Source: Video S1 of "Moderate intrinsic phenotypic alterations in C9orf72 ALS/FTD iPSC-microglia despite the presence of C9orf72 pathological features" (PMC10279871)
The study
The authors differentiate iPSCs from healthy controls and from ALS/FTD patients carrying the C9orf72 repeat expansion into microglia (iPSC-MG), grow them without other brain cell types, and compare their properties and functions.

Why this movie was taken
It belongs to an assay of how iPSC-MG handle synaptic material. The cells are C9orf72 ALS/FTD iPSC-MG on fibronectin-coated chamber slides, given synaptoneurosomes prepared from healthy control human brain. Grey is differential interference contrast; blue is Hoechst (live nuclear stain); red is pHrodo on the synaptoneurosomes, a pH-sensitive dye that fluoresces only in acidic compartments. Single merged panel, live confocal imaging, 20X objective. Images are stated to be every 10 min, in 2 h and 6 h series; the printed clock reads 0:00:00 in the first frame and 3:09:10 in the last usable one. It is unsure whether the file is one continuous series or selected parts, and whether every displayed frame is a separate acquisition. Scale bar 30 µm.

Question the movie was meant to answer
Do these cells take up the synaptoneurosomes, and how does the pHrodo signal behave over time and in which places?

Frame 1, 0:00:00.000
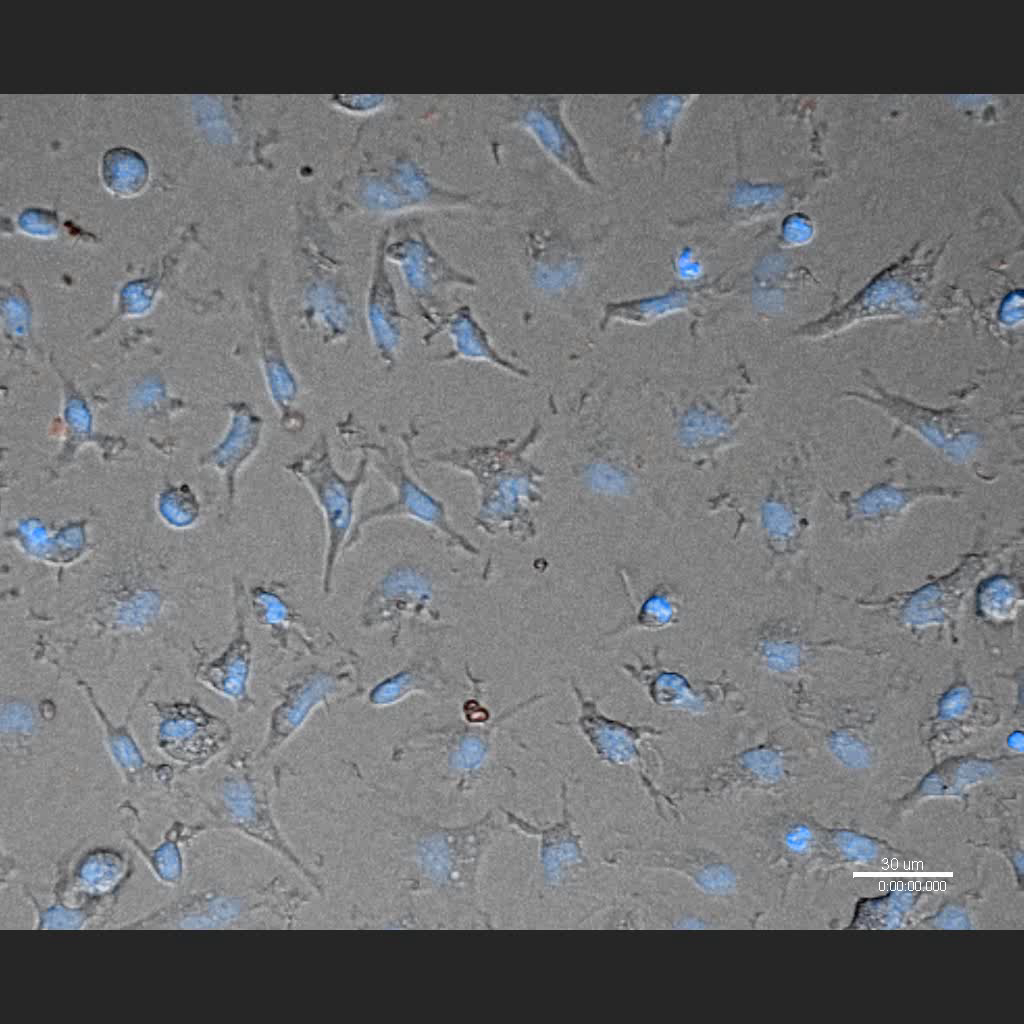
These are microglia derived from C9orf72 ALS/FTD patient iPSCs, grown without neurons and offered synaptoneurosomes: membrane-enclosed presynaptic endings, with synaptic vesicles, still attached to an enclosed postsynaptic compartment (PMC12423272). Microglia normally survey with motile processes, bind synaptic fragments through surface receptors, and wrap them in an actin-driven cup; in other iPSC-derived microglia, disrupting actin abolished uptake of pHrodo-labelled human synaptoneurosomes (PMC12238831). The sealed phagosome is then acidified by proton pumps and fuses with lysosomes. Because pHrodo brightens as pH falls, it reports arrival in an acidic compartment rather than contact alone, so the experiment probes both uptake and phagosome maturation.

At clock zero, most cells carry little or no detectable pHrodo signal, so little cargo has yet been acidified. The cells are adherent and varied: some are spindle-shaped or branched, others spread thin, and a few are rounded or packed with vacuoles. One intensely Hoechst-stained nucleus is broken into lobes and probably belongs to a dying cell, which could itself become prey. Other bright nuclei are round and sit in smooth, intact-looking bodies, which could be dying or simply rounded living cells.

Weak pHrodo signal marks a few sites, notably a compact, refractile clump beside a process-bearing cell's nucleus and a patch against another cell's body. These could be early uptake or dense aggregates on the surface, since pHrodo is dim rather than wholly dark at neutral pH. One frame cannot separate these; brightening and movement with the cell would favour internalisation.

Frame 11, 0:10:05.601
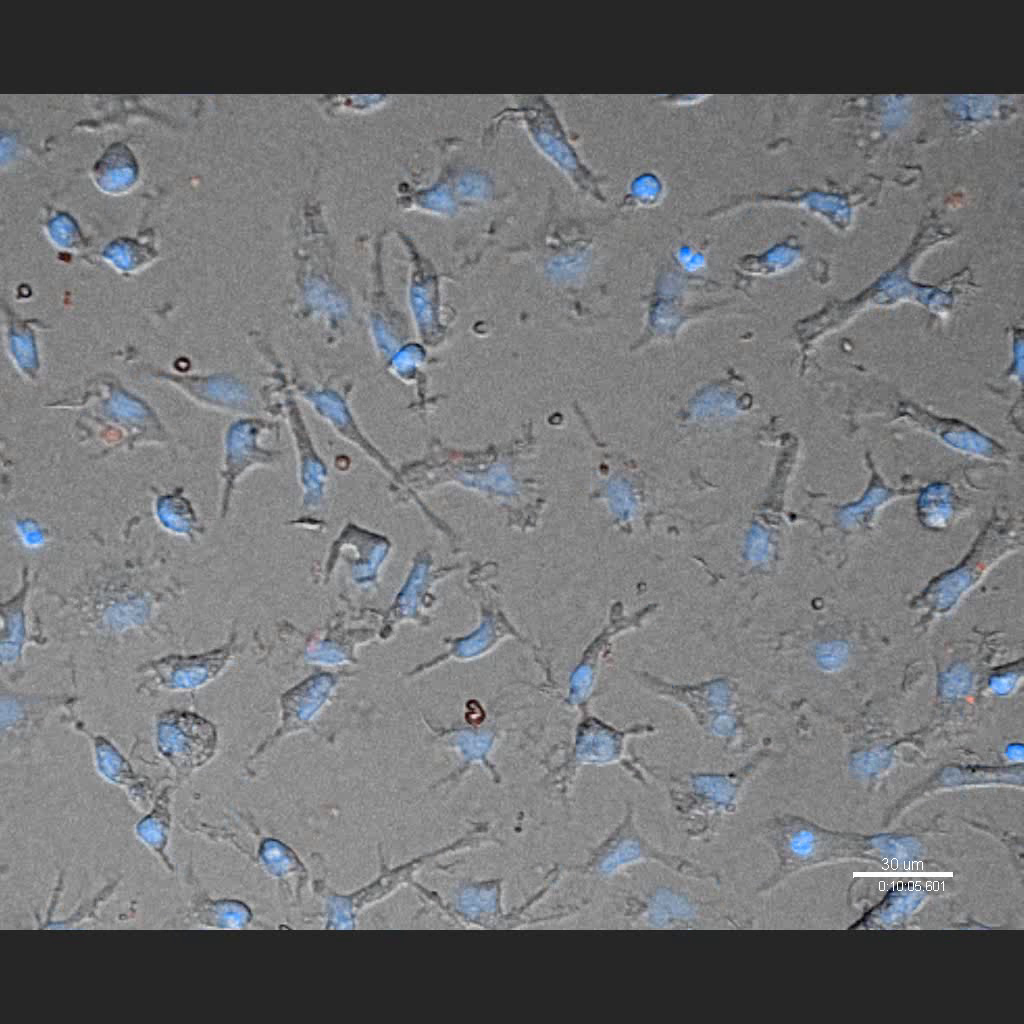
The microglia are moving and reshaping quickly, and a few cells now carry small pHrodo-bright spots, consistent with the first cargo reaching acidic compartments. Over ten minutes many cells have shifted, extended or retracted processes, or spread, as expected of actin-driven surveying. This probably raises their chance of meeting particles.

New spots sit close to nuclei in a few cells on the right, including an elongated one. That location fits phagosomes carried inward, though cargo lying on top of a cell is not excluded. On the left, a cell that appears to be the one with the earlier pHrodo patch has moved roughly 15 µm with a similar patch still beside its nucleus. If so, the patch is attached or internalised, not stuck to the substrate.

The refractile clump keeps its place while its cell rearranges its processes, so its uptake remains unproven. Several ring-like particles, some weakly pHrodo-positive, now lie between cells, probably settled aggregates, so faint signal alone does not prove acidification. Most cells still show little signal.

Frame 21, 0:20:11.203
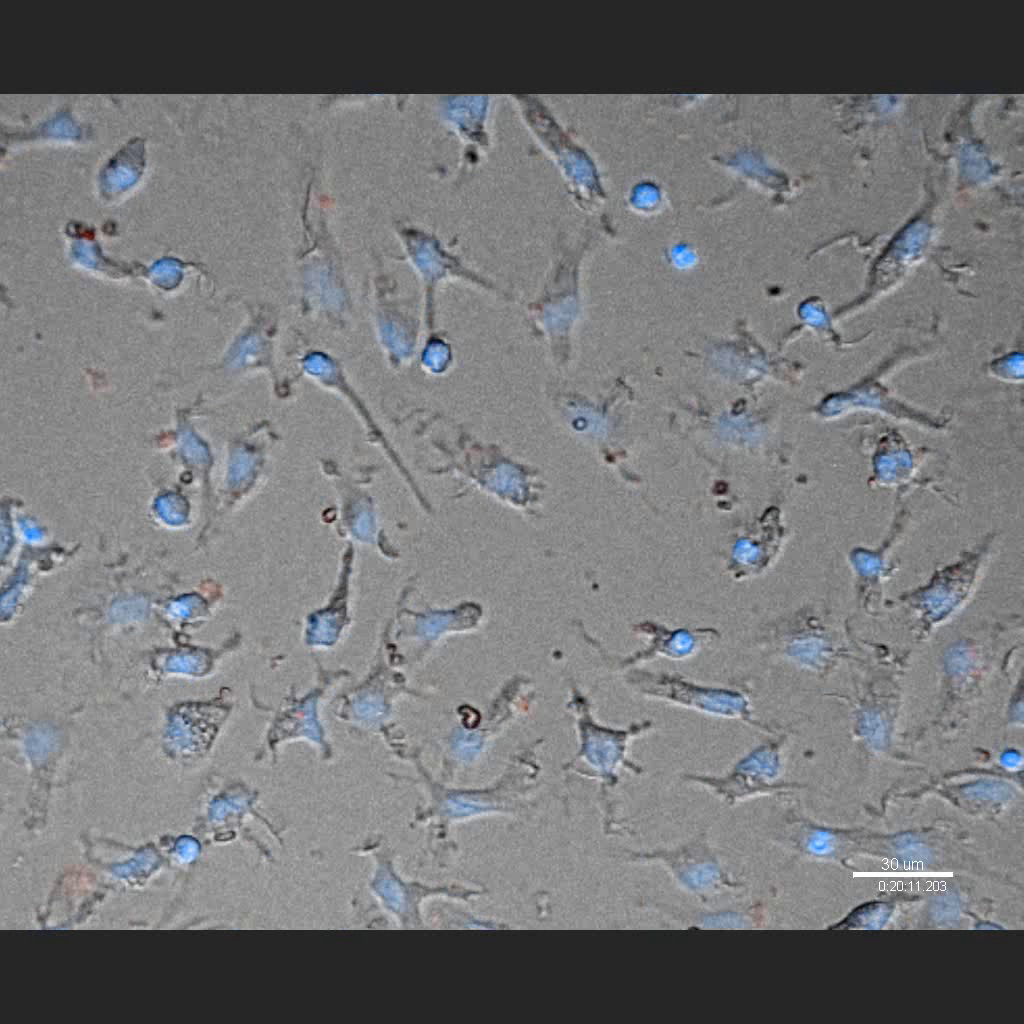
The microglia are probably now gathering synaptic material as well as surveying, and more of them carry pHrodo-positive cargo, though the signal is still sparse and mostly weak. At upper left, a cell has one of the brightest spots against its nucleus, within a cluster of dark particles at its edge. A similar particle lay just beside what is probably the same cell ten minutes ago, which fits capture followed by early acidification. On the right, an elongated cell that had one clear spot is now shorter and more granular, with several small, weak puncta, suggesting that its cargo was redistributed or joined by new particles.

Many ring-like particles have left their earlier positions, and some rings now touch cells or overlie nuclei. Uptake could explain this, but so could drift or surface sticking. The refractile clump has barely moved beside its reshaping cell and is not clearly brighter, so simple attachment remains likely. With such large displacements between observations, most individual cells cannot be matched securely.

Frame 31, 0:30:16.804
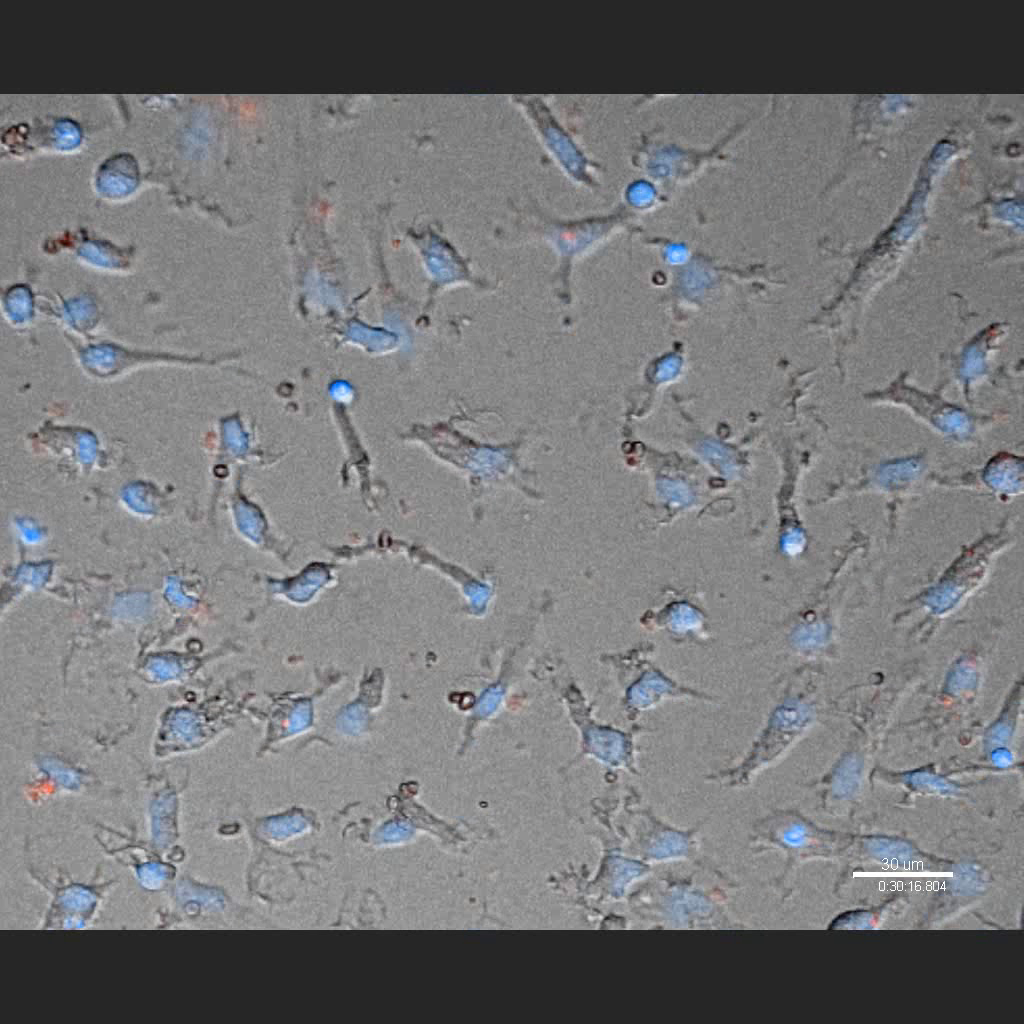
More microglia now appear to be acidifying cargo: pHrodo is stronger at several sites, though most cells remain almost dark. The thinly spread cell on the right, which barely moved, gives the firmest case. Its faint puncta have given way to brighter spots at one end of the nucleus, fitting phagosomes that are acidifying or clustering there. The nearby elongated cell also has more distinct puncta, and a new spot overlies a nucleus in an upper central cell. At lower left, a bright cluster abuts a nucleus, but its origin cannot be traced.

Capture is less certain. Rings lie along processes, including one joining two cells, and the upper-left cell keeps its particle cluster at its edge, so pHrodo there could still be on surface-bound aggregates. The refractile clump shifted slightly and now looks like adjoining rings without clear brightening, which still favours attachment.

Two compact, intensely Hoechst-stained nuclei stayed nearly still while microglia came to lie against them. One was fragmented earlier and is probably a dying cell; the other fills a smooth, round body and could be dying or a rounded living cell. A similarly bright, round nucleus sits at the tip of an extended, process-bearing cell, so brightness alone does not prove death. Contact could be inspection of prey, but no engulfment is visible.

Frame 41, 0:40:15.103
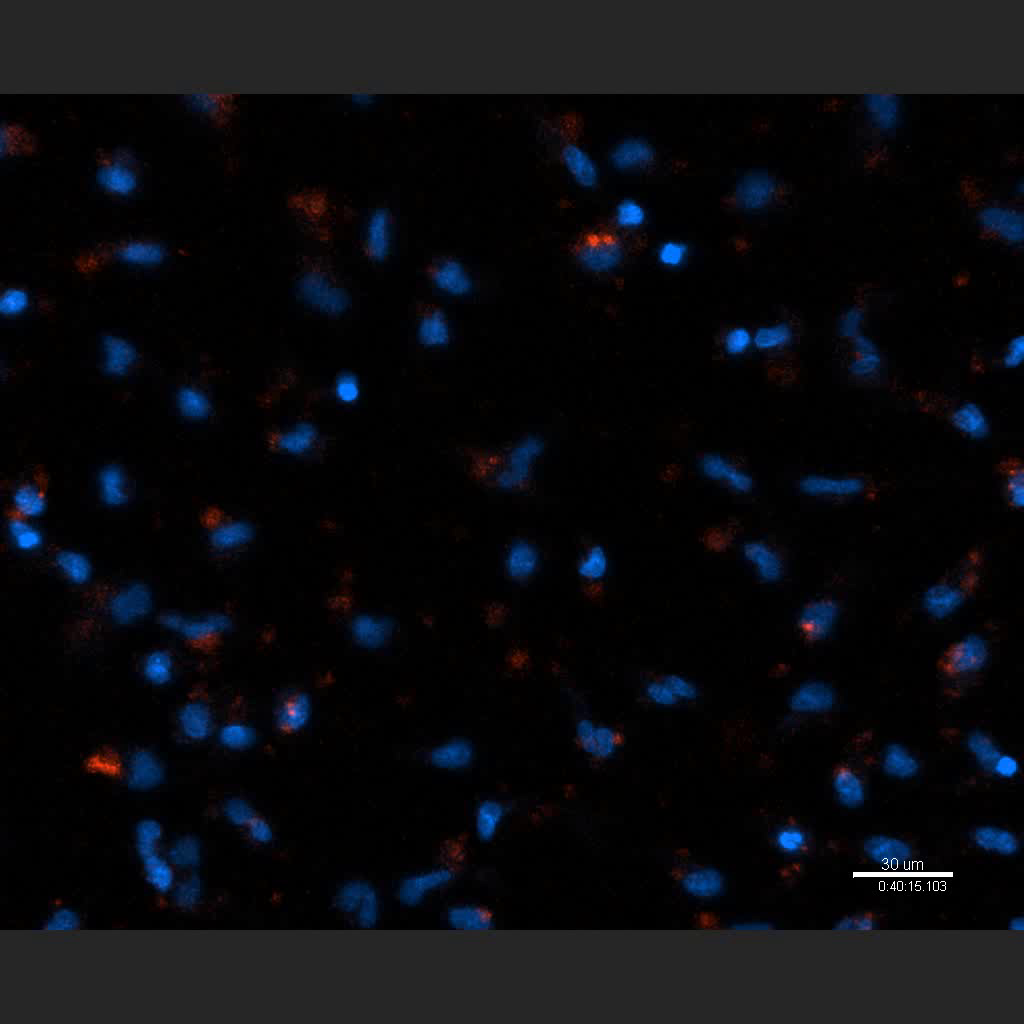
More of the microglia's cargo is probably now in acidic compartments, as pHrodo gathers beside or over roughly a fifth of nuclei. Because the DIC view of cell bodies is absent here, weak signal is easier to see, so only changes at traceable sites count. The upper central cell is the best: its nucleus has shifted about 8 µm and its single spot has become a brighter group, which fits several phagosomes acidifying or converging near the nucleus. On the right, a nucleus that lay under a dark ring now has a bright spot at its edge, perhaps that particle after uptake. The bright lower-left cluster appears to have travelled about 20 µm with its nucleus, so it is cell-bound, although possibly still on the surface.

Patches far from any nucleus could lie in processes or be loose aggregates. Near the upper central cell, one dying-type nucleus remains while its neighbour's nucleus has moved away, suggesting contact without engulfment.

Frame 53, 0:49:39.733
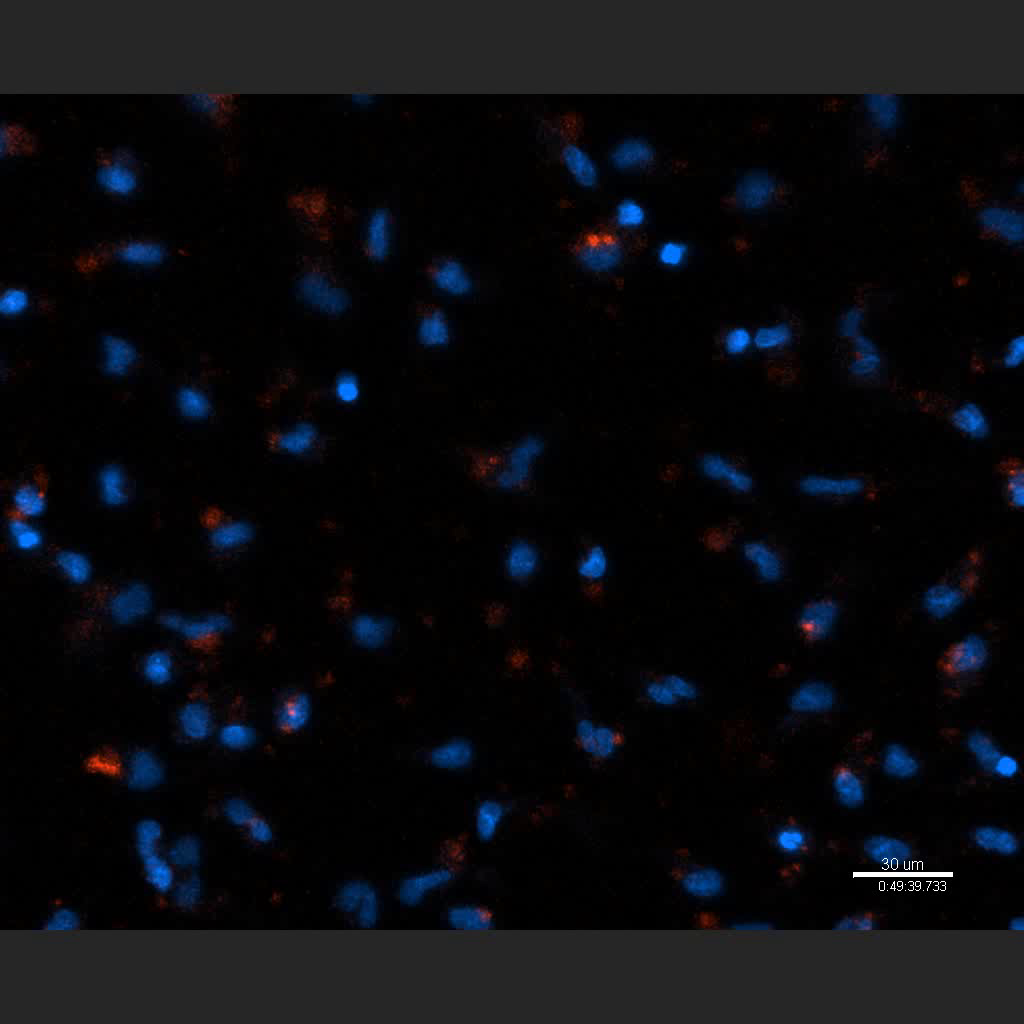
The microglia show no measurable change over these nine minutes, and this most likely reflects one acquisition held on screen while the clock ran on, not cells coming to rest. Every nucleus keeps its exact position and outline, and even the faintest pHrodo speckle is unchanged, although many of these cells moved several micrometres or more in earlier ten-minute intervals. Living cells would hardly all stop together, and phagosomes inside them would still be expected to jostle.

The interval therefore says nothing about whether uptake or acidification continued, paused or reached a plateau. The pHrodo groups beside the upper central and lower-left nuclei cannot be called stable phagosomes, and the unchanged dying-type nuclei are no evidence that their neighbours ignored them. The next new acquisition will have to show whether these signals brighten, merge or travel with their cells.

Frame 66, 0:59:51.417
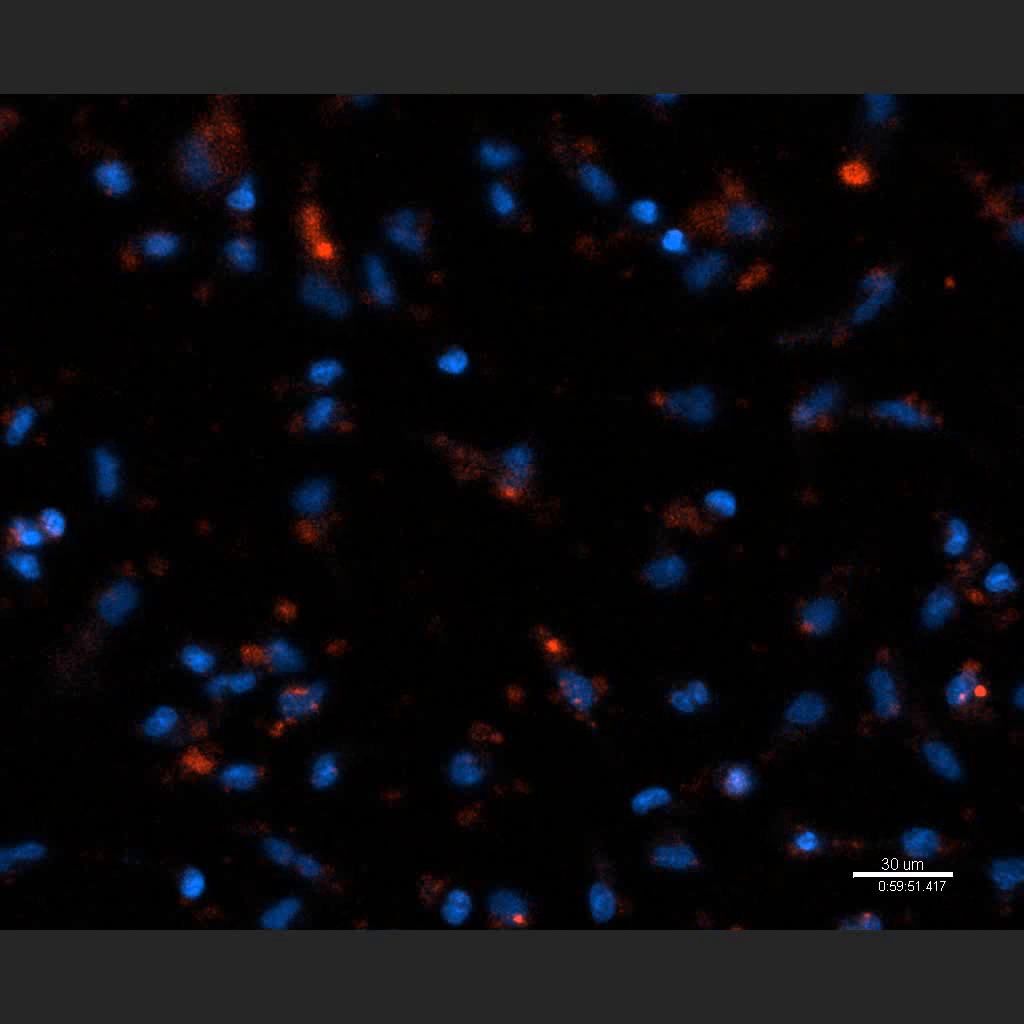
The microglia are now probably moving cargo into strongly acidic compartments, and pHrodo brightens sharply at several sites. The upper-left cell gives the best evidence: its nucleus barely moves, yet its diffuse patch becomes a bright streak ending in an intense spot about 12 µm closer to the nucleus. That fits phagosomes acidifying as motors carry them inward, where they can meet lysosomes. At lower left, a cell whose nucleus shifts only a few micrometres goes from a few spots to many puncta and arcs around it, and a lower central cell's spot intensifies just beyond its nucleus. A smooth, round, bright body about 7 µm wide has also appeared at upper right, about 20 µm or more from the nearest nucleus, so it may be a loose particle. Without DIC, internalisation remains inferred.

The upper-left streak and the round body are there by 0:50; the lower central spot intensifies only in the next image, near 1:00. Renewed movement supports the held-image reading. Nuclei with adjacent pHrodo rise from about a fifth at 0:40 to a third, so loading is spreading, though many cells remain dim. The upper central and lower-left clusters can no longer be matched securely. The two dying-type nuclei persist without visible engulfment.

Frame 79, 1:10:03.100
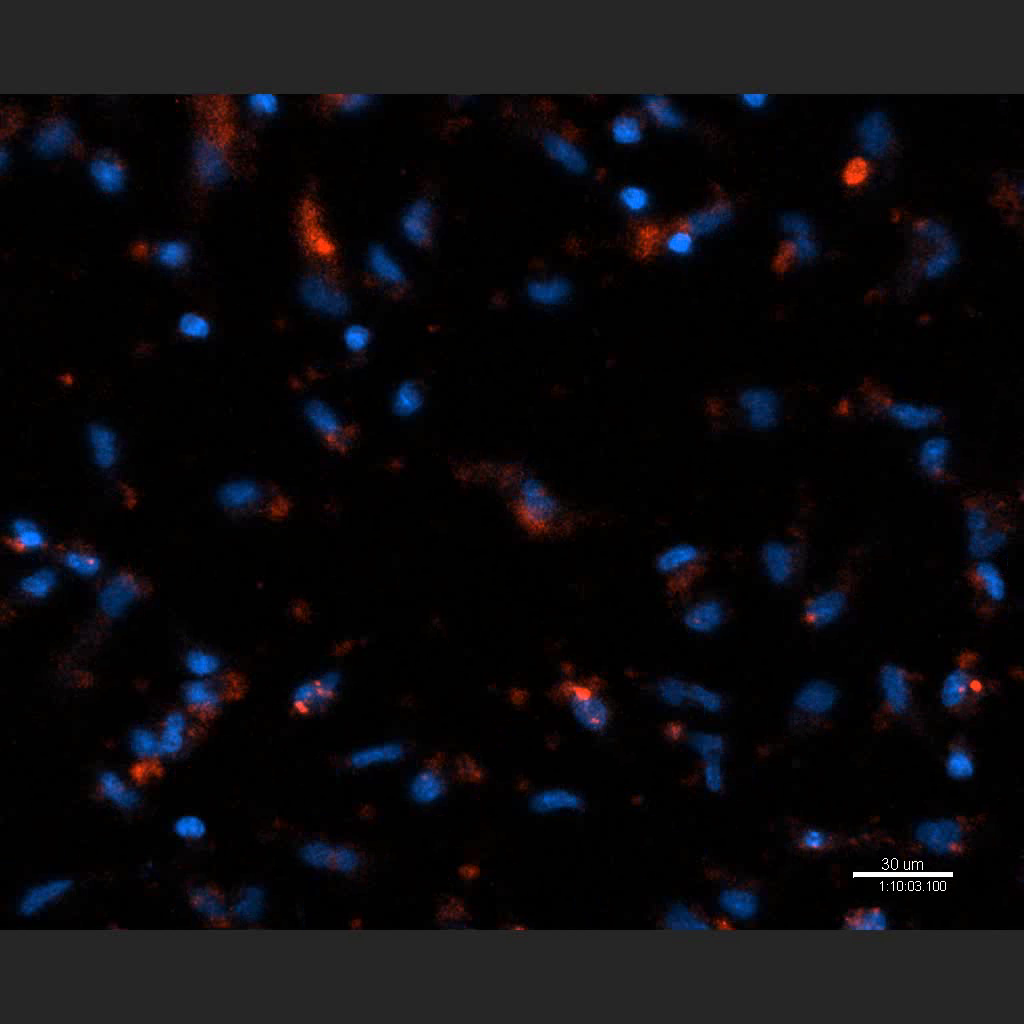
The microglia are probably drawing acidified cargo inward and gathering it near their nuclei. In the lower central cell, the bright pHrodo spot lay about 15 µm from the nucleus centre and is now only about 6 µm away, which fits motor-driven transport toward the lysosome-rich region, although body contraction could also carry it. The lower-left cell's scattered puncta and arcs now form fewer, brighter spots, perhaps through clustering or fusion. The central cell appears to have moved about 12 µm with its pHrodo, now concentrated beside the nucleus, so that cargo is cell-bound. By contrast, the upper-left streak barely changes, so its earlier inward shift has not continued.

The two dying-type nuclei have separated slightly. A pHrodo patch and its probable microglial nucleus now flank one of them, suggesting closer contact, but engulfment is unproven without DIC.

Loading also spreads: nearly half of the nuclei now have adjacent pHrodo, against a third ten minutes earlier, and total signal rises by about a quarter. These changes appear together in one new image, so their order within the ten minutes is unknown.

